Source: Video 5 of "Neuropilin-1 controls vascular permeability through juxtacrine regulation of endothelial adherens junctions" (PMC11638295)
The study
The authors delete NRP1, a VEGFA-binding co-receptor of VEGFR2, from endothelial cells or from all cells in mice, and test how vessels in different tissues respond to VEGFA.

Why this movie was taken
It is the antibody-control condition of a blocking experiment. The mouse lacks NRP1 in endothelial cells only (Nrp1 iECKO, tamoxifen-induced) and received isotype control IgG in the ear skin 24 h earlier; its partner received an antibody that blocks VEGFA binding to NRP1. The living, anaesthetised mouse's ear dermis is filmed by single-photon microscopy. 2000 kDa FITC-dextran circulates in the blood and is shown in pseudocolour by intensity. VEGFA (about 0.1 µl at 100 ng/µl) is injected into the dermis through a fine capillary needle. Single panel, 512 × 512 pixels. Frame interval and scale are not given; many frames are duplicates. The black lower band in the last frame is probably an incomplete scan.

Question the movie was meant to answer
Does the distribution of circulating dextran change after VEGFA injection in this control-antibody mouse, and if so where, when and how much?

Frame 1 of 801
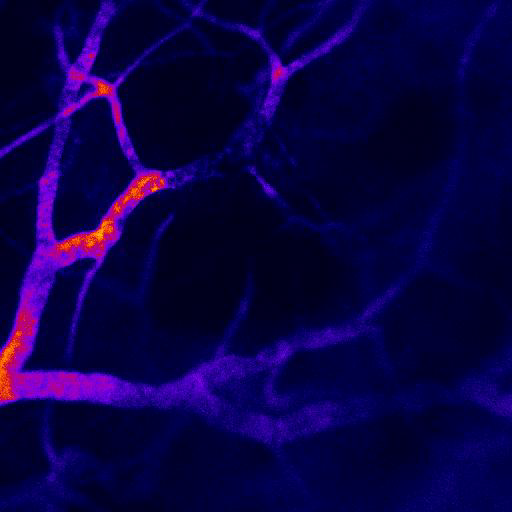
The endothelium of this ear dermis is holding its barrier: FITC-dextran stays within sharply bordered vessels, and the tissue between them is nearly dark, with no leakage plume. Thin capillaries join wider vessels that converge on a broad trunk, probably post-capillary and collecting venules, though a still frame cannot show flow direction. In several wide segments, brighter and dimmer lanes run side by side, probably plasma-rich and red-cell-rich streams that have not mixed. Dimmer, blurred vessels and the faint gap in one connecting vessel more likely reflect depth or focus than lost perfusion.

Dextran of 2000 kDa is normally retained by endothelial cells sealed through VE-cadherin junctions. In other work, VEGFA activates VEGFR2, and Src signalling from its Y949 site loosens these junctions (PMC4814575); in mouse ear skin, large tracers then escape at discrete sites from venules and from the capillaries feeding them (PMC6048163).

Here the endothelial cells lack NRP1, VEGFR2's co-receptor, but perivascular and other dermal cells should retain it. Control IgG leaves that remaining NRP1 free to bind VEGFA, and it might present the ligand to endothelial VEGFR2 or hold it away. The injection will test whether these vessels still open. No needle or response is evident yet, so I read this as the baseline; any faint interstitial haze already present must be discounted later.

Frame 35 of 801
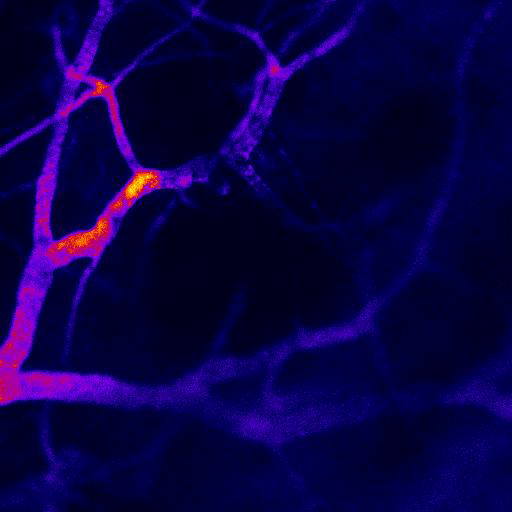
The endothelium still retains the dextran: vessel borders stay sharp and the interstitium between them stays as dark as at the start, with no plume or spreading haze. For most of the interval the network is steady, apart from shifting bright streaks in the broad trunk and its tributary, which fit plasma and red cells moving through perfused venules.

The change comes late and abruptly. The wide vessel below the upper branch point sharpens into two brighter lanes with a dimmer core, while several thin capillaries fade or blur and the vessels shift slightly together. Such simultaneous, opposite changes point to the dermis moving relative to the focal plane, perhaps as the needle presses on the ear, although no needle is visible. This supports the earlier reading that the faint gap reflects depth. The local brightening in the connecting venule stays inside its lumen, so it is not leakage. No VEGFA response can be claimed yet.

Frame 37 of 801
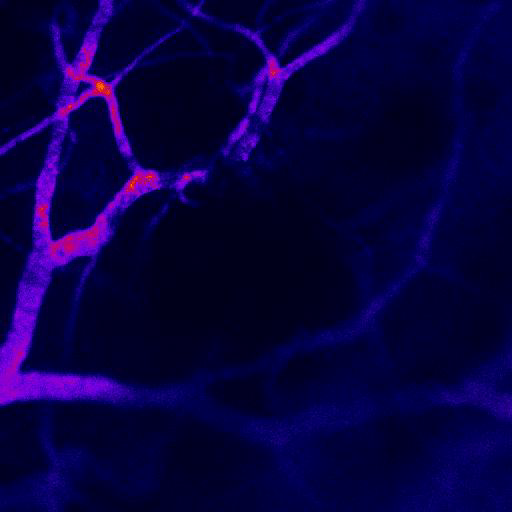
The endothelium is still not releasing dextran; the ear tissue around it has probably been pushed or indented. In a single frame step, the lower venous branches beside the avascular centre lose most of their signal and the side twig between them nearly vanishes. The gap in the upper connecting venule widens, while the trunk away from this zone stays bright. Leakage would add dextran outside the vessels, yet the interstitium stays dark.

Two mechanical effects could combine here, probably as the needle presses in, although no needle is visible. Vessels tipped out of the focal plane would look dim and soft, as the broad lower branch does. Pressure could also squeeze plasma from thin-walled, low-pressure venules, which would fit the narrowing of the upper branch of that pair. The widened gap could therefore include some compression, not depth alone as I suggested earlier. Neither effect shows endothelial signalling, so no VEGFA response can be claimed, and later recovery of these vessels must not be mistaken for leakage.

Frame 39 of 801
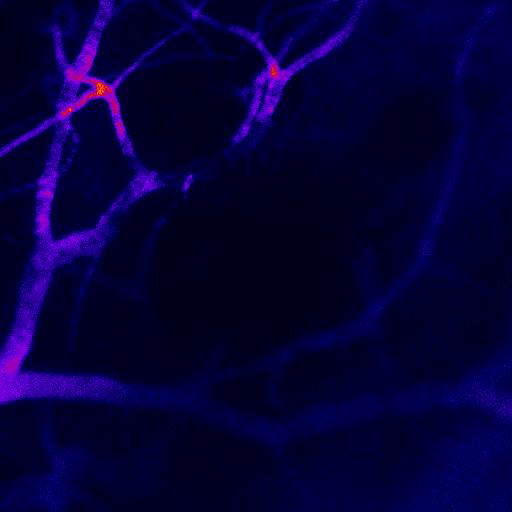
The ear tissue is probably still being pressed, and the deformation now reaches farther through the venous network without breaching the endothelial barrier. The gap in the upper connecting venule widens again: the pieces of lumen beside it shrink to one small dextran-filled remnant, and the paired vessels above it end sooner. On the trunk side, the same venule loses its bright plasma streaks and its bend looks thinner. The lower trunk and its side branch also dim, so the trunk is no longer spared as it was in my last note, while the small junction upstream stays bright.

Dimming that spreads outward from the dark centre fits tissue tilting out of focus. The thinned venule suggests some squeezing too, and a pinched segment could also cut plasma inflow to the vessel beyond it; these frames cannot separate the two. The dextran lost from these lumens does not appear in the interstitium, which argues against leakage. There is still no evidence of a VEGFA response.

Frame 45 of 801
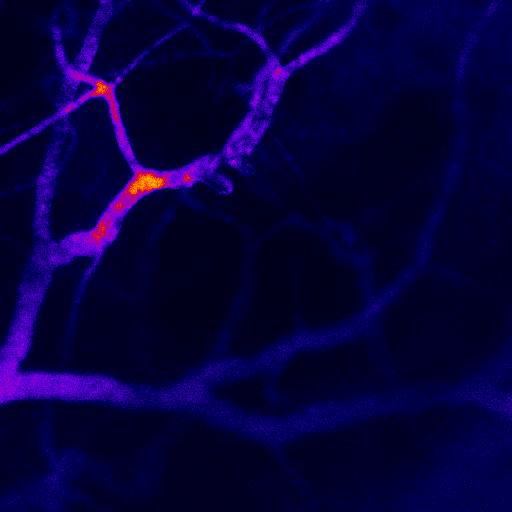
The pressed dermis is probably springing back, and its venules refill or return to focus with their barrier intact. Recovery is stepwise: the connecting venule's trunk-side segment brightens first while its gap stays open and the paired lanes above shorten further. The gap then closes in a single frame step, leaving one continuous lumen. The lower branches sharpen as well, and faint capillaries appear across the centre, so calling it avascular was wrong.

The upstream trunk dims as these vessels return, which points to tissue moving through the focal plane. The venule's wider, brighter lumen also fits release from compression, with dextran-rich plasma re-entering; its junction is now brighter than before, perhaps because few red cells are mixed in.

The new hook beside the reopened venule has a defined outline, so it is probably a small side vessel rather than a leak. The surrounding interstitium remains dark. Whether VEGFA has been delivered is unclear, and no permeability response is visible.

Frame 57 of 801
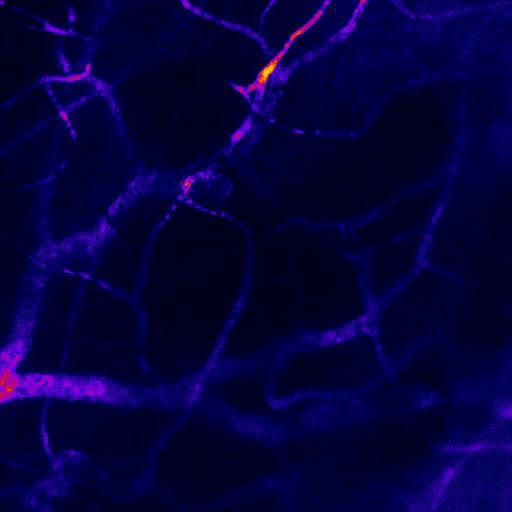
The connecting venule's endothelium is probably beginning to leak, just before the dermis shifts through the focal plane again and exposes its capillary bed. First, the dextran-rich patch at the venule junction gives way to a brighter stretch nearer the trunk, then evens out, as mixing plasma moving toward the trunk would. Between frames 49 and 53, while most vessels hold steady, a soft-edged haze appears beside the venule, under its bright core and next to the hook, and becomes nearly twice as bright. Tissue on the venule's other side stays dark. Unlike the plasma patch it does not move along the lumen, so early dextran escape is likely, although a small vessel tilting into focus could contribute.

Vessel edges then sharpen and, one frame step later, the connecting venules blur and dim while fine capillaries appear across the field. So many vessels cannot have grown or been recruited that fast. Several capillaries are beaded, probably because red cells in single file exclude dextran and separate short plasma plugs. Two meet at a bright spot beside the hook, supporting a small side vessel there.

Tissue around these capillaries stays dark. Brighter haze and bands at the lower right edge could be out-of-focus vessels or tissue.

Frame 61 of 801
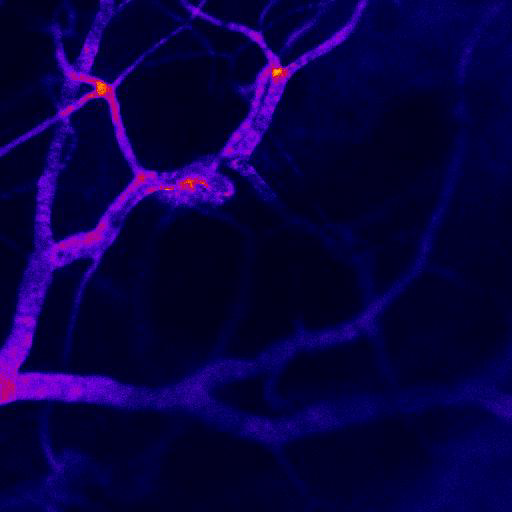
The dermis has moved back through the focal plane, so its venules return and its capillary bed drops out of view, and the suspected leak beside the connecting venule comes back stronger. The shift is gradual at first, then completes in one step: the wide vessels sharpen and the beaded capillaries fade together, as depth change predicts. The streaks near the lower right edge also disappear, so they were probably other-plane tissue rather than retained leaked dextran.

Around the hook, the connecting venule now holds a bright core inside a broad, speckled, soft-edged swelling, while neighbouring venules keep crisp walls. The haze under the core is about half as bright again as it was just before the focal excursion, so focus alone explains it poorly, and dextran is probably escaping between endothelial cells there. The hook keeps its own rim at the swelling's rounded end, at both depths, which still fits a small side vessel.

The tissue on the venule's other side remains dark, so escape is so far one-sided and confined to this short stretch. It comes soon after the pressing ended, so a response to VEGFA and an effect of the needle are both possible.

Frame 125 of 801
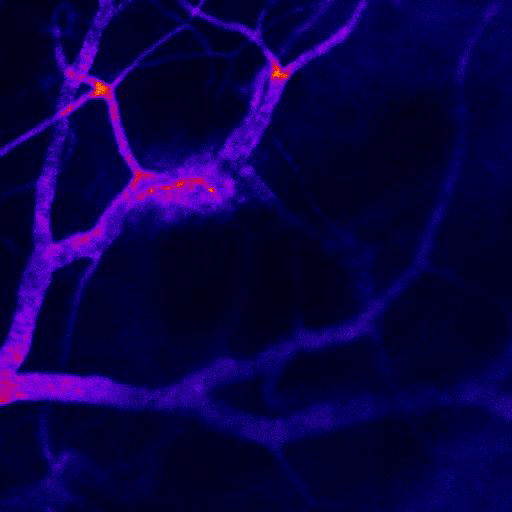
The connecting venule is now plainly leaking: its endothelium has opened enough for 2000 kDa dextran to enter the dermis. The cloud first fills the side facing the lower venules, where it brightens fast and levels off by about frame 120. Haze on the opposite side, facing the upper capillary loop, starts later, around frames 70 to 80, and is still rising. The cloud has a fading outer edge, veils the hook and extends along the venule toward the trunk, blurring that segment's walls. Nearby venules and capillary junctions stay comparatively sharp and no brighter, so focus or a general rise in plasma tracer cannot explain it.

The bright core lengthens but stays centred on the venule, perhaps marking plasma in the lumen or dextran held near an exit site. Local VEGFA probably loosened endothelial junctions through VEGFR2 despite absent endothelial NRP1. In the same kind of ear preparation, injecting VEGFA but not buffer caused such leakage (PMC6048163), which favours VEGFA over the needle. However, this is also where the tissue was deformed and this movie has no buffer control, so injury remains possible. Distant venules show no comparable leakage, which fits a local stimulus but does not distinguish the two.

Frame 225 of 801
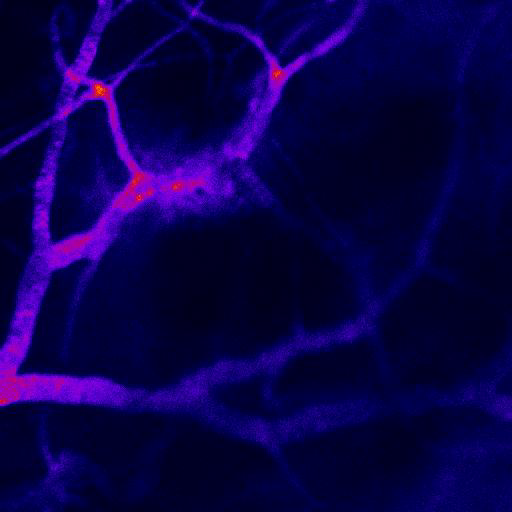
The connecting venule keeps leaking, but the leak is changing sides. Haze facing the lower venules, where escape began, has passed its peak and loses about a fifth of its gain, while the side facing the upper capillary loop gains more than half again. A new haze develops across the junction, in the tissue toward the trunk, and a weaker one in the corner beside the segment joining the trunk; both places were dark. Summed over the tissue, extravascular dextran signal rises by about half, so supply still exceeds loss. Endothelium near the junction has probably opened too, although dextran could have crept around the vessel from the first site.

The bright core loses its far end while the plasma signal strengthens near the junction. This suggests that the core partly reflects changing flow in the lumen, rather than dextran fixed at one exit. A small dark spot persists within the cloud, perhaps a cell or matrix that excludes so large a tracer.

Gradual extension without another obvious tissue jolt fits continuing VEGFA-driven junction opening, but a needle-made tear could also keep leaking. The trunk and lower venules still show no plume.

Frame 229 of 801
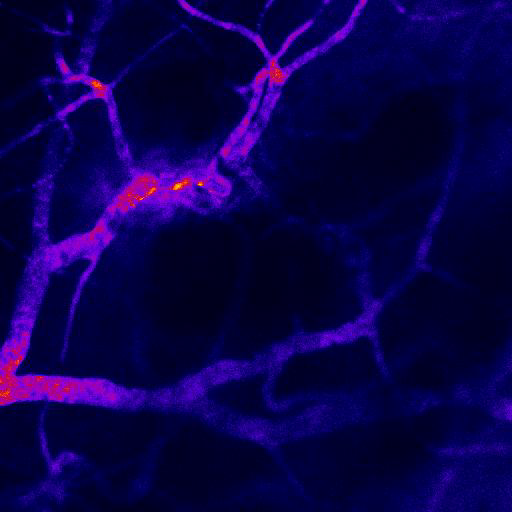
The dermis has moved through the focal plane again, giving a sharper view of a leak that has not clearly grown. Within a few frames the upper trunk and long connecting capillary fade while other capillaries and the streaks at the lower right edge come into view. That is optical sectioning, not recruitment, and the brighter lower venule needs no rise in plasma dextran.

The haze around the connecting venule survives this shift, including the fainter part toward the trunk, which confirms that dextran occupies a volume of tissue outside the endothelium. Inside it, the core resolves into a thin, broken, intense thread, perhaps a narrow plasma stream or dextran concentrated along the wall.

The hook stands out again with a defined rim around a dark centre, as it did before the cloud veiled it. It is therefore probably a small vessel loop that predates the leak, though dextran outlining a cell or injury is not excluded. The sharp gap beside it reopens, so renewed pressing is possible. VEGFA action and needle damage remain unseparated, and more distant venules show no plume.

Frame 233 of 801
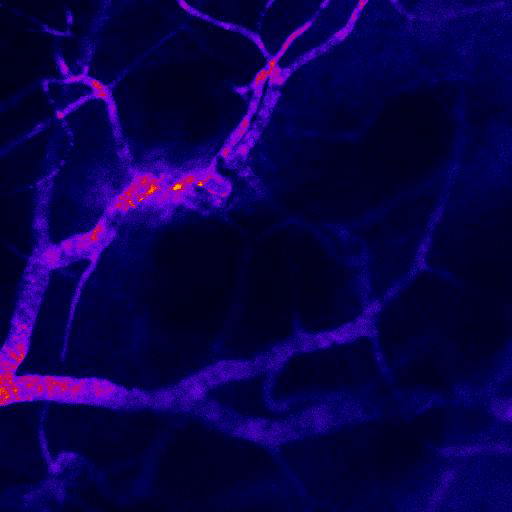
The leak around the connecting venule holds steady. The dermis briefly moves deeper or shallower through the focal plane and comes back, probably with breathing or needle pressure. During that excursion the trunk and lower venules dim while a looped capillary beside the lower branch sharpens, and both changes largely reverse. Back at nearly the same plane, the dextran cloud has much the same width and brightness as before, so leaked tracer has not measurably increased in these few frames.

The middle capillary feeding the upper junction brightens and the junction's bright patch shifts toward that side. The same capillary stood out in the earlier focal excursion that exposed the capillary bed, so depth explains this better than a new division of plasma and red cells between branches. By contrast, the most intense spots in the leaking segment keep their positions. That favours dextran held in slow plasma, at the wall or near an exit site over the free-flowing plasma stream I also considered. The adjacent gap stays open, and no new plume appears elsewhere.

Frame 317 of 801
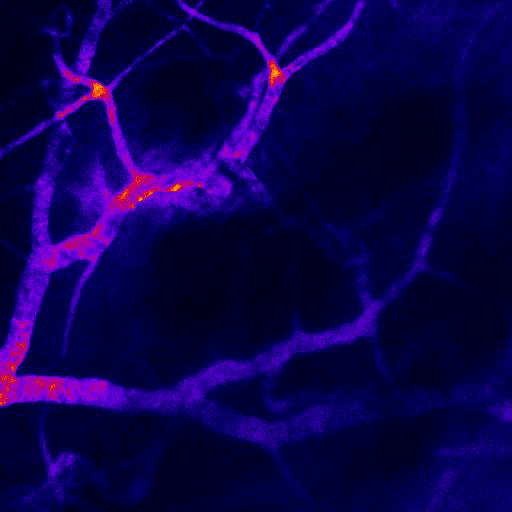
The endothelium near the junction is still leaking, and the clearest gain is now on the side facing the trunk. After a quick focus shift that brings the upstream capillaries into view, the vessels hold nearly the same plane, yet the faint haze there roughly doubles into a plume with a pointed finger of dextran, and it levels off only near the end. Fainter dextran also reaches the darker patches between the plume and the trunk wall. The plume is now brighter than the outer haze on either flank of the older cloud, which supports local opening at the junction over creep from the first site. The finger probably follows looser matrix or a gap between collagen bundles.

The older cloud along the connecting venule no longer behaves as one. Its side facing the lower venules keeps fading, by about a fifth, so loss or spread there outpaces escape, while the side facing the upper capillary loop is held or slightly gains. Its intense spots keep their positions, strengthening the case for dextran held in slow plasma or at the wall. The brighter capillary junctions stay sharply bordered, so they show plasma and focus rather than leakage.

Extension along the venule fits local VEGFA action, but injury is not excluded. The trunk and lower venules still show no plume.

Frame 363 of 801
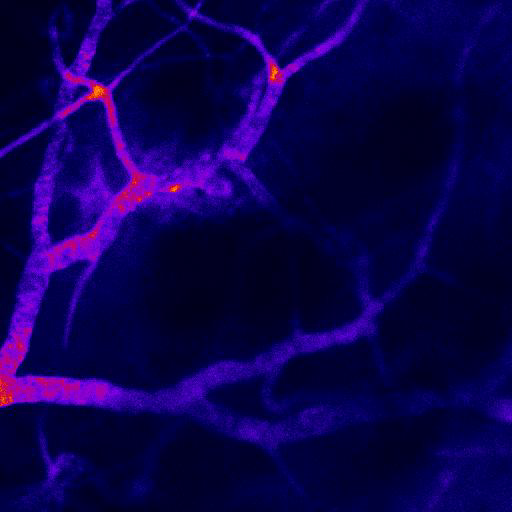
The leak has reached a near plateau: the endothelium may still be letting dextran out, but the clouds on both sides of the connecting venule neither widen nor brighten clearly. The pointed finger toward the trunk keeps its place and length, as expected if escape has slowed or if so large a tracer moves poorly through dermal matrix.

The interval's main change comes at its end. Crossing capillaries near the upper trunk sharpen, and a thin vessel running from the gap toward the lower venules becomes more continuous, so the dermis has probably shifted slightly through focus again. At the same moment the intense thread breaks up, leaving one bright spot, while the lumen at the junction looks wider and more even. Focus could explain this, as could renewed plasma flow washing dextran from the lumen. The lost spots therefore weaken my claim that all of them were fixed; the surviving one may still be wall-held tracer.

The hook now resembles a small ring, still unidentified. The trunk and lower venules show no plume, so the response remains local.

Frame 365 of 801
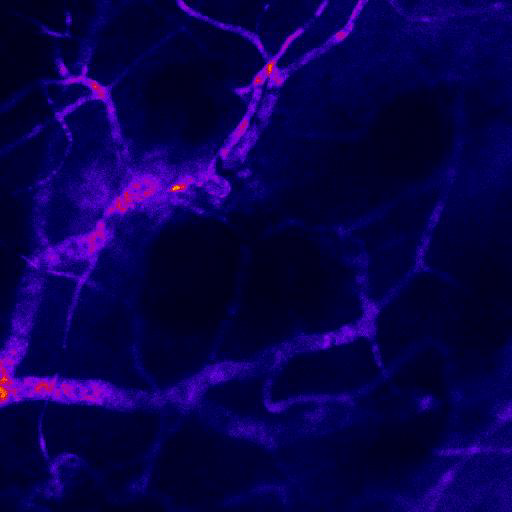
The dermis jumps to another depth in one frame step, giving a second slice through a leak that has not measurably grown. The upper trunk and long connecting capillary fade while fine capillaries sharpen across the field, too fast for recruitment.

Dextran haze persists on both sides of the venule, so it fills tissue depth. Toward the trunk, the pointed finger gives way to a rounder, diffuse cloud; the finger was probably one slice of that cloud, which weakens my matrix-channel idea. The brightest spot keeps its place across both planes, favouring held dextran over tracer being washed away.

Above the gap, a narrow, bright vessel now separates from the broader, dimmer venule and continues toward the leaking segment, so those paired lanes were probably two adjacent vessels rather than unmixed blood streams.

The venule also looks pinched between junction and trunk. Tilt out of focus or pressing could explain this; active constriction is not shown. The lower venules still show no plume.

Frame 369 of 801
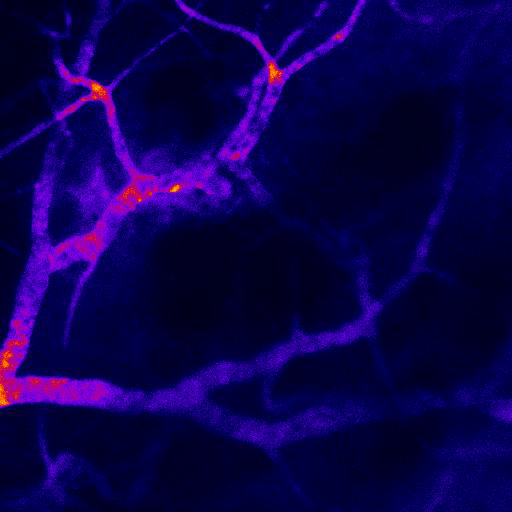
The dermis completes its excursion through focus and returns, and the endothelial leak comes back with it, not obviously enlarged. The venules first dim further while fine capillaries sharpen. They then reappear within one frame step and stay steady, too fast for dilation or new perfusion.

The connecting venule is again wide and continuous from junction to trunk, so its apparent pinch was probably tilt or brief pressing, with no sign of active constriction. Dextran haze persists on both sides at every depth. The pointed finger toward the trunk reappears in its old position, which confirms it as a stable, depth-limited part of the cloud.

At the far plane, the intense core curves into the hook, favouring a small vessel loop over dextran outlining a cell. The core's brightest spot then returns to its place, so it could be slow plasma in that loop as well as wall-held tracer. The gap remains, and the trunk and lower venules still show no plume.

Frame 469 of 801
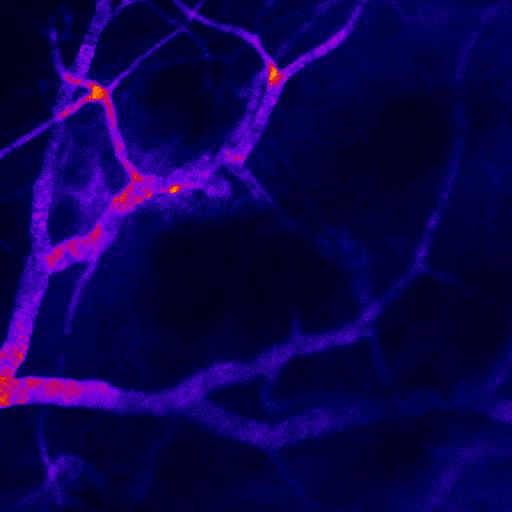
The leak has passed its peak: haze beside the connecting venule is beginning to thin, while the plume toward the trunk holds for most of the interval and slips only slightly at the end. Both flanks of the venule lose roughly a tenth to a sixth of their gain, gradually and with vessels near one focal plane. Escape has therefore probably slowed below the rate at which dextran spreads or clears, as expected when endothelial junctions reseal; in other ear-skin work, a maximum outside the vessel was taken to mark closure of leakage sites (PMC6048163). Bleaching of stationary tracer may contribute, but the unequal losses suggest it is not the whole cause.

Toward the trunk, the haze keeps its pointed finger and shows a clearer side arm reaching toward the trunk wall, around darker patches. Dextran this large probably spreads unevenly through the matrix, which partly revives the matrix-channel idea I had weakened, though a slight focus change could also sharpen the pattern.

Inside the vessels, plasma-rich streaks shift at the junction and in the segment joining the trunk, so blood still flows past the leak. The brightest spot stays fixed, favouring held or slow-moving tracer. The lower venules, still perfused, show no plume; the response remains local, with VEGFA action and needle injury unseparated.

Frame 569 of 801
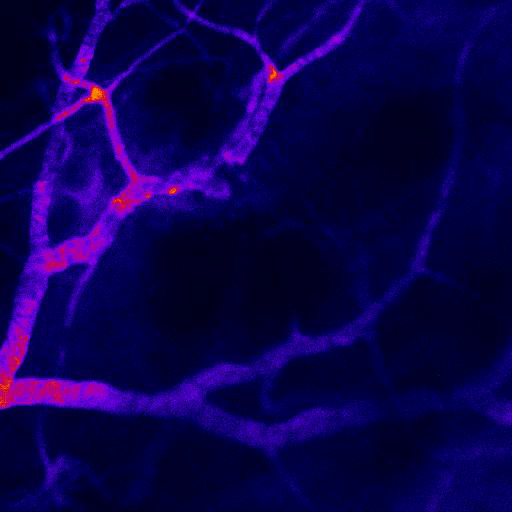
The leaked dextran is now thinning in the dermis, fastest where the leak began. The haze facing the lower venules loses about a third of its remaining signal, the side facing the upper capillary loop about an eighth, and the trunk-side plume about a tenth. The connecting venule looks slimmer because the surrounding veil fades and its walls show again, with no evidence of constriction. The thin vessel running from the gap toward the lower venules fades, returns and fades again, while the gap repeatedly opens and closes, which fits tissue rocking through focus. The thinning instead runs steadily in one direction, so focus alone cannot explain it. Endothelial junctions have probably largely resealed, letting dispersal and clearance exceed any continuing escape.

The plume toward the trunk keeps its finger. A narrow curved structure now hugs the trunk wall nearby and is probably a small vessel, so part of the side arm I called leaked dextran may be lumen.

Plasma-rich streaks keep rearranging at the junction and in the segment joining the trunk, so blood still passes the leak, and vessels there do not dim as the haze does. Moving plasma is replaced while stationary dextran can bleach, so bleaching may add to the loss. The brightest spot stays put. The lower venules show no plume.

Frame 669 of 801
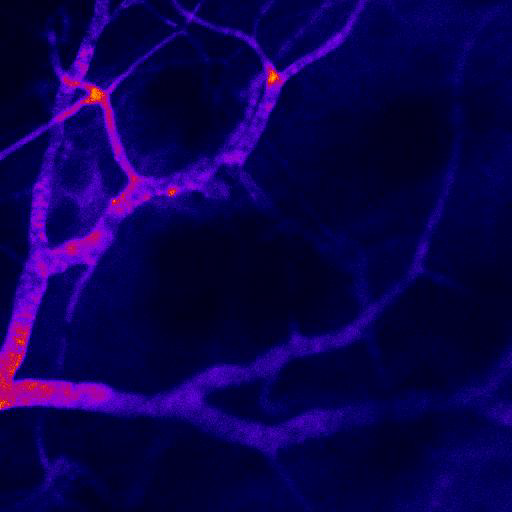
Dextran that escaped earlier keeps leaving or dispersing: the haze on both sides of the connecting venule loses roughly another fifth, and the trunk-side plume about a tenth. The gap closes and the thin vessel leading toward the lower venules returns, so focus shifts a little, but the fading is gradual and continues through those reversals. No new outflow is evident, and net loss suggests that the endothelial junctions have mostly resealed, although a slow remaining leak would be hidden beneath it. Tracer this large probably moves slowly through matrix, which would explain why so much of the plume persists.

The plume toward the trunk keeps its general shape, while the narrow curved structure beside the trunk fades, as expected for a small vessel leaving the focal plane.

The lower trunk and the adjoining part of its side branch brighten modestly over the same period without spilling past their walls. That rise in lumen signal, opposite to the haze, shows that the tissue loss is not a general fall in circulating dextran. The brightest spot remains fixed and dims slowly. The lower venules show no plume, so the response is still local and its cause, VEGFA or needle injury, unresolved.

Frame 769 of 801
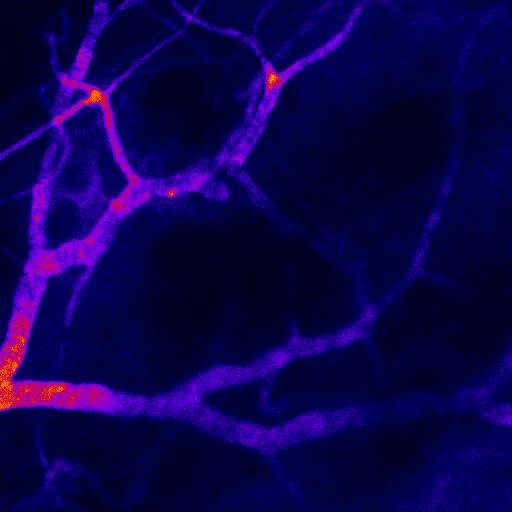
The leak continues to fade: the haze facing the lower venules loses about a quarter of what remained, the side facing the upper capillary loop about a sixth, and the trunk-side plume about an eighth. The plume keeps its finger, and the brightest spot stays fixed though it is slowly dimming. Such steady loss fits junctions that have largely resealed, with dextran dispersing or clearing; bleaching of stationary tracer may contribute.

Inside vessels, the lower trunk and the adjoining part of its side branch brighten further and peak around frames 730 to 745, then mostly fall back by the end. The capillary junctions and more distant lower venules do not follow, so a general rise in plasma dextran is unlikely. A passing stretch richer in plasma and poorer in red cells could explain it, as could a better focal position. Their walls stay crisp and the nearby interstitium dark, so the endothelium there is not leaking.

A focus shift contributes to other changes: the gap opens, the thin vessel toward the lower venules becomes more continuous, and the curved vessel beside the trunk returns. The slimmer connecting segment near the trunk is thus poor evidence of constriction.

